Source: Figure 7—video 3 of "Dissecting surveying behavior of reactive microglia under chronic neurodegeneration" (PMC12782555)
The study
The authors make acute cortical slices from Cx3cr1/EGFP mice, uninfected or infected with prions, and film myeloid cells (mainly microglia) to ask how they move and interact with neurons during chronic disease.

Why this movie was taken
It belongs to the set in which calcium is followed together with cell behaviour. The slice is from a mouse infected with the SSLOW prion strain, at the advanced stage according to the caption (the main figure legend says early clinical). EGFP (green) marks myeloid cells; Hoechst (blue) stains nuclei, described by the authors as neuronal; Calbryte-590 (red), a calcium-sensitive dye, was loaded into the whole slice, so its signal is not restricted to one cell type. The colour assignment is inferred from the dyes; red over green appears yellow or orange. Single panel, no drug mentioned. One frame every 5 min for 3 h, 10x objective, z-stacks of 10 planes about 2 µm apart; the file contains more frames than this interval implies. No clock; scale bar 20 µm.

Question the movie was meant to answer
Where and when does calcium signal appear in the EGFP-positive cells, and how, if at all, does it relate to what those cells do?

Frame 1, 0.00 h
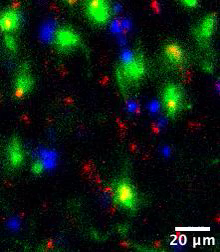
Microglia, the brain's resident macrophages, crowd this slice of prion-infected cortex. In healthy cortex they keep their cell bodies largely in place and survey neurons with fine, branched processes. ATP and other signals can raise their calcium through receptor-driven store release and calcium entry, influencing motility and phagocytosis. Here EGFP, driven from the Cx3cr1 locus, reports the myeloid cells, Hoechst marks nuclei described as neuronal, and Calbryte-590 reports calcium in any cell that took it up. The experiment asks whether calcium changes accompany movement or neuronal contact.

The microglia already look reactive: most have compact, rounded or elongated bodies roughly 10–15 µm across with few visible processes, although the finest branches may escape this objective. Several lie against nuclei, and one sends a tapering process toward another nucleus, which suggests contact but does not establish engulfment.

Calcium signal differs from cell to cell. Several microglia hold a compact Calbryte focus within the body, while equally bright EGFP neighbours show little. Such foci could be local calcium elevations, dye trapped in organelles or ingested material, or signal from overlapping cells. Many Calbryte spots lie outside EGFP-positive bodies, probably in neurons, other glia or debris. One frame cannot distinguish transient signalling from persistent loading.

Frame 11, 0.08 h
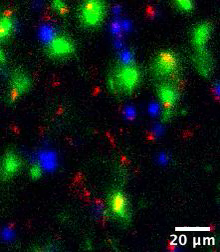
The microglia reshape within a single 5-min step, while their calcium pattern stays largely the same. The slice itself settles unevenly: nuclei near the upper left group and the large nucleus move less than 1 µm, but nuclei and Calbryte spots elsewhere move 4–6 µm. Much of the apparent travel is therefore tissue movement rather than crawling, and small changes in spacing between neighbours are unreliable here. Beyond that, the central microglia rounds up, and the process that reached toward the nucleus below it is no longer visible. The cell probably withdrew it by remodelling its actin, although a change of focal plane could also hide it, so that contact was brief or only apparent. Beside it, one microglia narrows into a compact body with a thin tail, while the cell above broadens toward it.

The same microglia keep their Calbryte foci, and the central cell reshapes without acquiring an obvious one. This weakens the idea of brief spikes and favours sustained calcium or dye held in organelles or ingested material, but 5-min sampling cannot exclude repeated transients. In the narrowing cell the focus now sits where body meets tail, perhaps cargo repositioned by the shape change.

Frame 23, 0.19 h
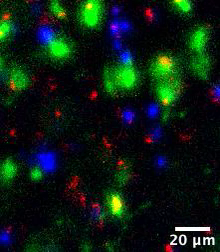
The microglia keep changing shape within stable neighbourhoods: beyond the shared slice drift, cell bodies barely travel while their edges and processes remodel. The central microglia draws EGFP signal up beside the nucleus above it, probably a short process along a neuron. On its other flank, the faint crescent becomes a distinct lobe, either a broad protrusion or a second microglia coming into focus. The tailed microglia thins its tail and widens against the cell above; their outlines now blend, which fits close contact or overlap in depth but is not evidence of fusion.

The tailed cell's Calbryte focus shifts a few micrometres from the tail junction into the base of the body. It moves as one compact spot, as cargo or a loaded organelle would, although a local calcium domain could also follow the remodelling. The microglia above keeps its focus in place, and the reshaping central cell still shows no strong one. Visible remodelling therefore does not require a detectable calcium rise at this sampling.

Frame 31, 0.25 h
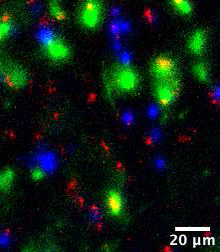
The microglia keep remodelling their edges, and while most bodies hold their places, one begins to move onto its neighbour: the microglia of the upper left group slides against the adjacent nucleus, so EGFP now overlaps about a quarter of the nuclear area where there was almost none. This could be the start of wrapping or overlap in depth.

The central microglia's newest extensions prove short-lived. It loses the EGFP signal beside the nucleus above it, so that process probably retracted within about 5 min. On its flank, the lobe thins into a faint, tapering strand reaching away from that nucleus, which favours a flexible protrusion over a second cell body, though a change in depth could look similar. The tail of the neighbouring microglia fades further, while its body stays against the cell above.

Near the edge of this group, two blended EGFP profiles resolve into separate bodies. They were probably touching or overlapping microglia, which shows that merged outlines need not mean fusion.

The paired microglia and the strongly Calbryte-positive cell below keep their foci, and the central cell still gains no clear one. This persistence through shape change continues to favour held dye or sustained calcium over isolated spikes, and gives no sign that calcium rises accompany remodelling.

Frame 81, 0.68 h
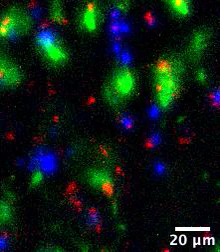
Two microglia have now broken from the stay-in-place pattern, and only one of them carries a Calbryte focus. The strongly Calbryte-positive cell polarizes and moves: its EGFP-rich body advances steadily, 3–4 µm every 5 min and about 15–18 µm in all, broadening and dimming in front while a thin process trails behind. On the far side of the large nucleus, a second microglia crawls about 18 µm in the same 25 min, yet the part of it in view shows no Calbryte above background. Fast crawling therefore does not require a detectable focus. Actin-driven protrusion with rear contraction probably moves both.

The first cell's Calbryte focus follows but lags, ending between body and tail. It looks less blended mainly because EGFP has moved off it, not because of a clear calcium rise. Rear-held lysosomes or ingested cargo would explain this; a sustained rear calcium domain remains possible.

The upper left microglia spreads until its EGFP overlaps well over half of the neighbouring nucleus, suggesting partial wrapping or overlap in depth, without a strong focus. The central microglia extends a process sideways, withdraws it, reaches the nucleus below for about 5–10 min and retracts, favouring brief surveying over engulfment. In the adjoining pair, the upper focus persists, while the lower one weakens and lies higher as the bodies merge into one elongated profile.

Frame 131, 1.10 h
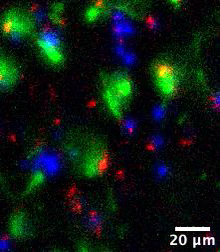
The central microglia now sustains a contact it previously dropped. Its process returns to the nucleus below by 0.76 h, then thickens into a broad wedge whose tip stays within about 3 µm of that nucleus to the end of the interval. Return and reinforcement suggest targeted interaction, so "brief surveying" no longer covers its behaviour, though the nucleus remains outside it. The cell still gains no strong Calbryte focus.

The migrating microglia slows, then speeds up again, and its trailing process fades, probably by rear retraction. Its Calbryte focus stops lagging: from 1.02 h it moves along the body's flank and meets a smaller, nearly stationary Calbryte spot ahead. Cargo carried forward explains this well, whereas a calcium domain fixed to the cell rear does not; a moving domain remains possible. The second migrating microglia covers another 8 µm and settles near a nucleus by about 1 h, still without a visible focus.

In the merged pair, the lower focus travels more than 10 µm up through the shared profile into the upper focus as the profile shortens and rounds. Total Calbryte signal there stays within a few percent, so the brighter overlap reflects gathered material and EGFP rather than a calcium surge.

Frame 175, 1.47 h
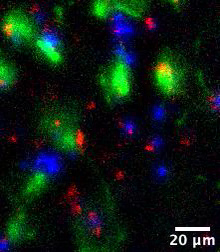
The migrating microglia is now crawling fast: it covers about 20 µm in about 20 minutes, with a broad, faint EGFP veil ahead, a denser body behind and a faint thin strand trailing from its rear. The veil is probably a thin, actin-rich protrusion, though depth blur could contribute. The stationary Calbryte spot it met by 1.02 h is gone from its site once the cell has passed, by 1.36 h, while another just off its path remains. The cell may have swept the first spot up or displaced it; a depth change could also hide it. The veil now spreads over a further small spot that was already there, so that new overlap is not a calcium rise in the microglia and does not show uptake. The large focus travels with the cell on its trailing flank and is no brighter at the fastest steps. Carried cargo remains likeliest; a persistent rear-flank calcium domain also fits.

The central microglia loses its wedge by 1.19 h, regrows a thin process to the same nucleus by 1.36 h, then withdraws it as its body lengthens toward the nuclei above. The contact I called sustained is therefore better read as repeated revisiting. No strong Calbryte focus accompanies it, while the rounded pair keeps its focus without moving away. Beyond them, another microglia spreads or focuses into view over the uppermost nuclei of the row.

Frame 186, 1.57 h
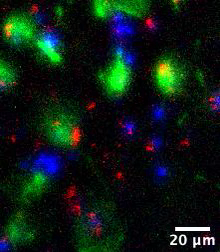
The migrating microglia's front stalls while its body keeps catching up. In one reshaping step, complete by 1.53 h, its dense EGFP body shifts about 5–6 µm into the veil, whose leading edge gains no ground. The cell becomes more compact, probably as actomyosin contraction draws the rear in behind a stalled front. Its large Calbryte focus moves about 4 µm the same way and widens on the trailing flank, while the small spot under the veil stays nearly in place. The focus follows the cell body imperfectly and does not clearly flare with the contraction, which again fits carried cargo better than a motility-linked calcium transient.

The central microglia withdraws its flank strand and becomes teardrop-shaped, with a narrow process reaching the nuclei above, so its surveying has switched targets without a strong Calbryte focus. Lower down, a faint microglia around a Calbryte-spotted nucleus continues a slow brightening. This could be gradual spreading over the nucleus or movement into focus; the spots barely change.

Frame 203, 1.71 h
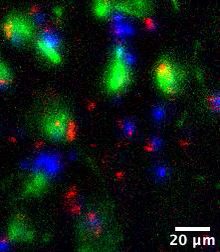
The migrating microglia slows from a crawl to a near halt: its dense body moves about 5 µm farther into the veil, most of it by 1.62 h, without clear gain at the front, while its large Calbryte focus advances about 4 µm. The focus becomes narrower on the trailing flank without a flare, probably as the rear catches up and carries its cargo with it. The small spot becomes more compact but hardly travels, even as the dense body surrounds it. That could be the start of engulfment or overlap in depth; the spot travelling with the cell would support uptake.

The central microglia keeps its process on the nuclei above while its remaining flank bulge disappears and its body narrows, mainly after 1.64 h. It seems to be remodelling around a retained contact, still without a strong Calbryte focus. The microglia below the large nucleus shortens its tapering end into a blunt profile over the same step, probably by retraction, and likewise shows no calcium rise. Visible reshaping again proceeds without a detectable calcium change.

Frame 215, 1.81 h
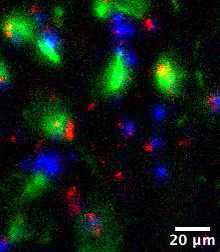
The central microglia starts probing a second direction while keeping its hold on the nuclei above. By 1.78 h, a broad, faint EGFP skirt spreads from its lower flank toward the migrating microglia, while the opposite end narrows to a point at those nuclei. The skirt is probably a thin actin-driven protrusion, though depth blur could contribute. Still no strong Calbryte focus appears.

The migrating microglia has nearly stalled. Its dense body stays put and its large focus moves only about 1 µm, staying on the trailing flank. The small spot remains within the EGFP profile, but because the cell is not travelling, its stillness cannot distinguish uptake from overlap.

The microglia below the large nucleus regrows a tapering end, so its earlier retraction was reversible; the one farther below narrows from a broad body to an elongated profile. In the rounded pair, the Calbryte-EGFP overlap broadens slightly without a clear surge. Remodelling and calcium signal remain uncoupled at this sampling.

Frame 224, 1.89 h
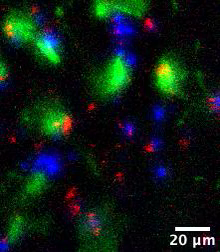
The central microglia shifts its effort from the nuclei above to its new flank. By 1.86 h the pointed end at those nuclei shortens by about 4–5 µm and blunts, while the faint skirt spreads wider and the dense body broadens behind it. Partial retraction on one side with protrusion on the other suggests it is redistributing its actin-driven activity, so the hold I described is loosening, though its tip still lies at or near the nuclei. It still shows no strong Calbryte focus.

The migrating microglia's body and veil barely travel, but its large focus moves about 4 µm inward and forward, overlapping the EGFP edge more. The focus covers about a fifth more area, much of it where it reaches the small spot, so internal transport or rear retraction carrying cargo fits best, while a small calcium increase is possible. The small spot stretches toward it without travelling; the two could be approaching within one cell, but neither fusion nor uptake is shown.

The microglia in the rounded pair remain nearly unchanged and keep their focus.

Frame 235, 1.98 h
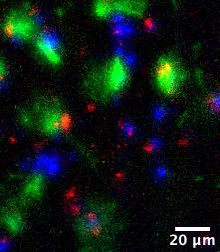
The central microglia pulls back from the flank it had just started probing, in one reshaping step complete by 1.95 h. Its dense body narrows and gathers on the side still touching the nuclei above, leaving the skirt as a fainter veil whose edge lies about 3–4 µm farther out. The thin, probably actin-rich lamella seems to persist without the cell body following, so the shift away from those nuclei I described was not sustained. It still shows no strong Calbryte focus.

Below the large nucleus, two microglia now approach each other: the lower one rounds up, and faint EGFP bridges the gap, suggesting contact or overlap in depth.

The migrating microglia stays stalled. Its large focus rounds up and moves about 2 µm without clearly flaring, while the small spot hardly travels. The EGFP strand that has trailed behind its rear since the fast crawl has lost its far part and is now about 20 µm long, which fits a trailing process retracting toward the cell, though another cell's branch remains possible. These shape changes again show no matching calcium rise.

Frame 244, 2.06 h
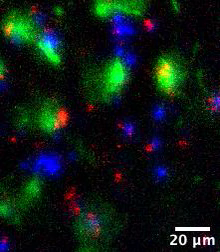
The migrating microglia resumes pulling itself together, in one reshaping step complete by 2.03 h. Its dense body draws forward about 2 µm while the surrounding veil thins, leaving a faint patch ahead, so the lamella is probably partly withdrawing or changing depth. The large Calbryte focus advances about 2–3 µm with the body, while the small spot hardly moves, and the two now abut. The joined signal covers about a third more area than the large focus did before it reached the spot. The spot accounts for part of this; spreading cargo or a modest calcium increase could supply the rest. The growth comes while the cell is nearly stalled, so it does not mark faster movement. Fusion or uptake is still unproven. The strand near its rear shortens to a diffuse, detached patch, which fits a retracted process.

Below the large nucleus, the lower microglia shifts about 8 µm sideways and upward, leaving a faint trail, while its neighbour tapers toward it. They remain close, with no Calbryte change.

The central microglia's body spreads back toward its lower flank, again without a strong focus.

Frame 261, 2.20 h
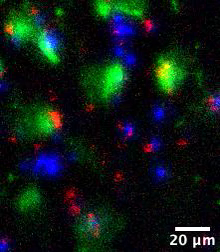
The microglia below the large nucleus lets go of it. By 2.14 h its tapering end withdraws, and by 2.20 h its body has rounded and sits about 5 µm farther off, probably through actomyosin retraction. The lower neighbour has disappeared from beside it by 2.14 h, by leaving the imaged depth or field or by overlapping this cell, so the approach I described did not become a demonstrable lasting contact. No Calbryte signal accompanies the withdrawal.

A rise does appear elsewhere. In the microglia lying along the upper left nucleus, weak Calbryte signal climbs by 2.20 h to roughly one and a half times its earlier level, while the central microglia's stays flat. This could be calcium in the microglia, or signal in the neuron or debris it touches.

The migrating microglia holds until 2.14 h, then edges forward about 2–3 µm. EGFP again joins its body to the faint patch ahead, so the lamella was not permanently withdrawn. Its large focus advances about 3 µm without a clear flare and reaches the small spot, which is no longer separately resolved. Coalescing cargo or simple overlap could explain this.

The central microglia blunts its end at the nuclei above and keeps its lower-flank skirt. A tiny Calbryte speck at its margin at 2.14 h fades by 2.20 h, too weak to establish a calcium transient.

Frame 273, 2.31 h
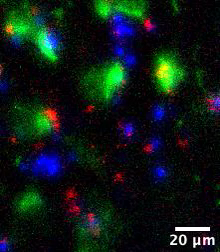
The microglia stay in place and then remodel together in one step by 2.29 h, mostly tightening against what they already touch. The microglia nearest the upper left group narrows into a crescent along its neighbouring nucleus, its free tip drawing in about 2 µm and EGFP following the nuclear edge more closely. This looks like tighter contact, perhaps partial wrapping, but not engulfment. It shows no strong Calbryte focus, although its weak signal stays above its earlier level.

The migrating microglia's dense body creeps about 1–2 µm forward, while its large focus spreads from a compact patch into an arc with a thicker upper lobe and thin lower tail. Ingested material or loaded organelles deforming along the rear flank would explain this without a calcium surge. The tail lies where the small spot had been, so it may be that spot, joined to the focus or merely overlapping it. A faint Calbryte spot outside this cell disappears, through lost signal or a change of depth.

The central microglia sharpens its lower end to a point and keeps its skirt. Weak Calbryte specks reappear along its opposite margin, too faint to tie to the reshaping.

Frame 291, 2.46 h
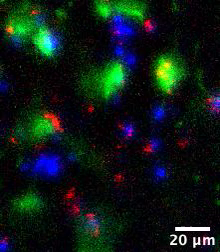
The crescent-shaped microglia by the upper left group moves farther onto its nucleus while other cells pull in, in two steps, by 2.38 h and 2.46 h. It retracts its free tip about 4 µm and thickens, and its EGFP now overlaps about three quarters of the nuclear area, more than at any earlier time. This strengthens the case for partial wrapping, though overlap in depth remains possible. Its weak Calbryte signal rises a little further over the same minutes, still without a strong focus, so here contact and calcium signal may be linked, in either cell.

The migrating microglia's dense body rounds up and settles about 2–3 µm toward the large nucleus as its veil dims, probably because the lamella retracts or leaves the imaged depth. Its Calbryte arc swings to follow the new curve of the trailing flank, briefly showing two lobes before becoming continuous, without a clear flare. Deformable cargo or loaded organelles pressed along that flank would behave this way, though a calcium domain there cannot be excluded.

In the rounded pair, the Calbryte focus now resolves into two adjacent lobes, so the earlier merging was probably close apposition or overlap rather than lasting coalescence. The central microglia slightly blunts its lower tip and its skirt dims, again with no matching calcium rise.

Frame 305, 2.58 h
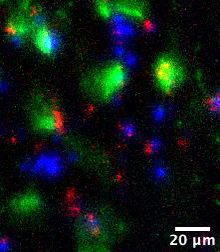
The migrating microglia changes direction: in one reshaping step, complete by 2.56 h, it withdraws the faint EGFP ahead of it and spreads a new veil sideways, toward the upper left group, reaching about 12–15 µm beyond its dense body. The body becomes smaller and shifts about 3–4 µm. This probably reflects repolarization, with actin assembly moving to a new edge, although a depth change could contribute. Its Calbryte arc straightens into a band along the same flank without clearly flaring, as deformable cargo would. Specks above the band lie where a faint Calbryte spot already existed, so they need not be new calcium signal or part of this cell.

The crescent-shaped microglia keeps its broad overlap with the upper left nucleus, and its weak Calbryte signal climbs to about twice its level before 2.1 h. The rise lasts across several time points, so it is not a brief flicker, but it stays far dimmer than the migrating cell's focus.

The central microglia refills its skirt: EGFP brightens there and the lower tip widens, while the opposite end stays by the nuclei above. It still lacks a strong focus. In the rounded pair, the two Calbryte lobes partly merge again, so their separation was not lasting. In these cells remodelling again shows no matching calcium rise.

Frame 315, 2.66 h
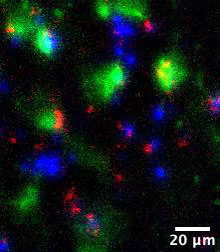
The microglia below the large nucleus reaches back toward it, so the release described at 2.20 h was not final. In one reshaping step by 2.64 h, its broad body narrows and tilts, its near end advances about 4 µm, and a faint EGFP strand spans most of the remaining gap. This is probably an actin-driven process re-testing a former contact. No Calbryte signal appears in the cell, so the approach again lacks a detectable calcium rise.

The migrating microglia largely loses its new sideways veil, leaving a compact body and faint haze, so the repolarization I proposed has not become migration. Its Calbryte band becomes slightly denser along the same flank while its total signal does not increase; cargo compacting as the cell tightens explains this better than a calcium rise.

The crescent-shaped microglia by the upper left group holds its raised Calbryte signal and gathers part of it into a speck at its upper end, where it meets the nucleus, without moving much. In the rounded pair, the focus becomes a small upper spot with a dimmer flank below.

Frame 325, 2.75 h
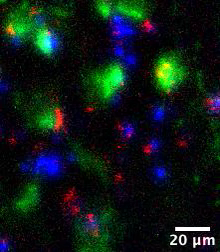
The microglia make one modest reshaping step by 2.72 h and then hold still. Beside the large nucleus, a diffuse EGFP patch tightens into a tapered band about 30 µm long, ending near the migrating microglia. It follows roughly the path of the strand left behind that cell, so it could be its trailing process, another cell's long process or a thin microglia, and a focus change could also sharpen it. It changes while the migrating cell's body stays put, which leaves its owner open. It carries no clear Calbryte signal.

The microglia below the large nucleus keeps its near end close, but the faint strand across the gap weakens, so renewed contact is not consolidated.

The migrating microglia's Calbryte band becomes thinner and slightly longer, reversing the recent compaction. That favours deformable cargo over a calcium rise, as the body hardly moves. The central microglia's skirt dims and narrows, while the rounded pair's upper spot and flank signal partly rejoin; in these cells reshaping again lacks a consistent calcium partner.

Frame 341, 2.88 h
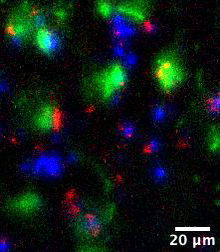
The microglia below the large nucleus withdraws again, so its return at 2.66 h was another short test rather than a renewed hold. By 2.81 h its tilted, tapering body rounds up and its near end pulls back about 4–5 µm; by 2.88 h it stretches sideways, parallel to the nucleus. Actomyosin retraction followed by protrusion along a new axis probably explains this, with no Calbryte signal in the cell.

The EGFP band beside that nucleus thins into an arc, then fades at its near end while persisting at the end nearer the faint microglia around the Calbryte-spotted nucleus. This fits a retracting process, possibly of that microglia, although a depth change could also do it.

The migrating microglia's body broadens along its Calbryte band, which thickens only slightly, so close packing explains it better than a calcium surge. The central microglia widens its skirt while a tiny Calbryte speck stays at its opposite margin. At the edge of the field, another microglia moves or focuses into view without a clear Calbryte focus.

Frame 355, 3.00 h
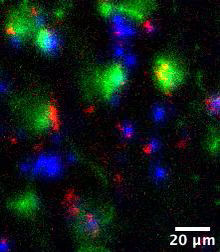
The microglia end the recording still remodelling in place, with one reshaping step by 2.98 h. The migrating microglia spreads a broad EGFP veil away from its Calbryte flank and its dense body becomes more diffuse, probably a renewed lamella, though depth could contribute. Its Calbryte band thins, lengthens and tilts with that flank without a clear flare, as deformable cargo would.

The crescent-shaped microglia loosens its overlap to about half to three fifths of the nucleus while its weak Calbryte signal stays raised. The microglia below the large nucleus turns from its sideways stretch into a triangle with a blunt corner toward that nucleus, so its withdrawal was again temporary, and gains no Calbryte signal.

The EGFP arc fades at the end I linked to the faint microglia and reappears at the end toward the migrating cell, so my reading of a process retracting into that faint cell is now weak; its owner is unclear.

Under the central microglia, a nucleus has brightened steadily with Hoechst since early in the recording. Such a slow climb suggests dye loading rather than engulfment, but it means this cell now lies over a nucleus, its own or a neuron's.

Across 3 h, Calbryte foci mostly persist and travel or deform with their cells, and unmarked cells remodel and even migrate. No consistent calcium–behaviour coupling appears, although faster transients would be missed.

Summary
Microglia in this prion-infected cortex combine local surveying with occasional migration, on tissue that settles unevenly by up to about 6 µm in the first step. One microglia crawls from about 0.25 h, fastest at 1.1–1.6 h (about 1 µm/min), travels roughly 55–60 µm relative to nearby nuclei by 1.89 h, then largely stalls while reshaping. A second, beyond the large nucleus, crawls about 18 µm between 0.25 and 0.68 h and settles by about 1 h. Most others remodel around nuclei. The central microglia repeatedly reaches a lower nucleus and withdraws between about 0.5 and 1.5 h, then favours the nuclei above while spreading and withdrawing a skirt. The microglia below the large nucleus lets go by 2.20 h, reaches back by 2.64 h and withdraws by 2.81 h. The upper left microglia moves onto its nucleus within 0.5 h and overlaps it most at 2.46 h. Protrusion and retraction are probably actomyosin-driven. Calbryte foci mostly persist: the migrating cell's focus travels with it and deforms into an arc by 2.31 h and a band by 3.00 h, and the rounded pair's lower focus travels more than 10 µm into the upper one by about 0.93 h, after which they stay. No microglia is clearly shown engulfing a nucleus.

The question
The movie answers this partly. Calbryte signal appears as compact, persistent foci in some EGFP-positive cells, including the fastest migrator and the rounded pair. Within the migrator, focus signal does not follow speed; the focus grows about a third at 1.8–2.0 h, when the cell has stalled and the focus meets another spot. Across cells the link is also loose: the second migrator moves as fast as the first over 0.25–0.68 h with no visible focus, though part of it may lie outside the field, while the pair keeps its foci after settling. The one clear rise is weak: Calbryte in the upper left microglia about doubles between 2.0 and 2.6 h as it covers more of its nucleus, but the signal could belong to that nucleus's cell. I therefore see no consistent coupling here. The same laboratory reports sustained calcium bursts in highly mobile microglia of prion-infected slices, and in aged mice irrespective of migration [PMC13365027]; the first migrator fits the former pattern and the second does not. Sampling every 5 min would miss brief transients, the brightest foci saturate the display, depth changes alter intensity, and Calbryte entered many cells, so the movie cannot rule coupling out or establish that the foci are cytosolic calcium.

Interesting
1. The migrating microglia's Calbryte focus overlaps EGFP at 0.00 h but lies largely beside it from about 0.7 h, and a stationary spot in its path is gone after it passes. A cytosolic calcium rise should share space with cytosolic EGFP, so this suggests a loaded vacuole, ingested material or attached debris; enlarged lysosomes are documented in prion-infected microglia [PMC11601909]. Confidence is moderate; confocal imaging with a lysosomal marker and a microglial genetically encoded calcium indicator would test it.

2. Two microglia migrate, one with a strong Calbryte focus and one without. They could be distinct states, responses to a local cue, or infiltrating myeloid cells. Their travel is clear, its cause unknown. Tracking many cells with their calcium, TMEM119 or P2RY12 staining afterwards, and P2Y12 blockade would help.

3. The microglia at the upper left nucleus overlaps about half to three quarters of it from 0.42 h to the end, and its Calbryte signal rises as overlap increases. Most enveloped neurons in prion disease are only partly encircled [PMC11601909], which this resembles, but overlap in depth or the microglia's own nucleus are possible. Confidence is low to moderate; high-resolution 3D imaging with neuronal-membrane and NeuN labels would decide.

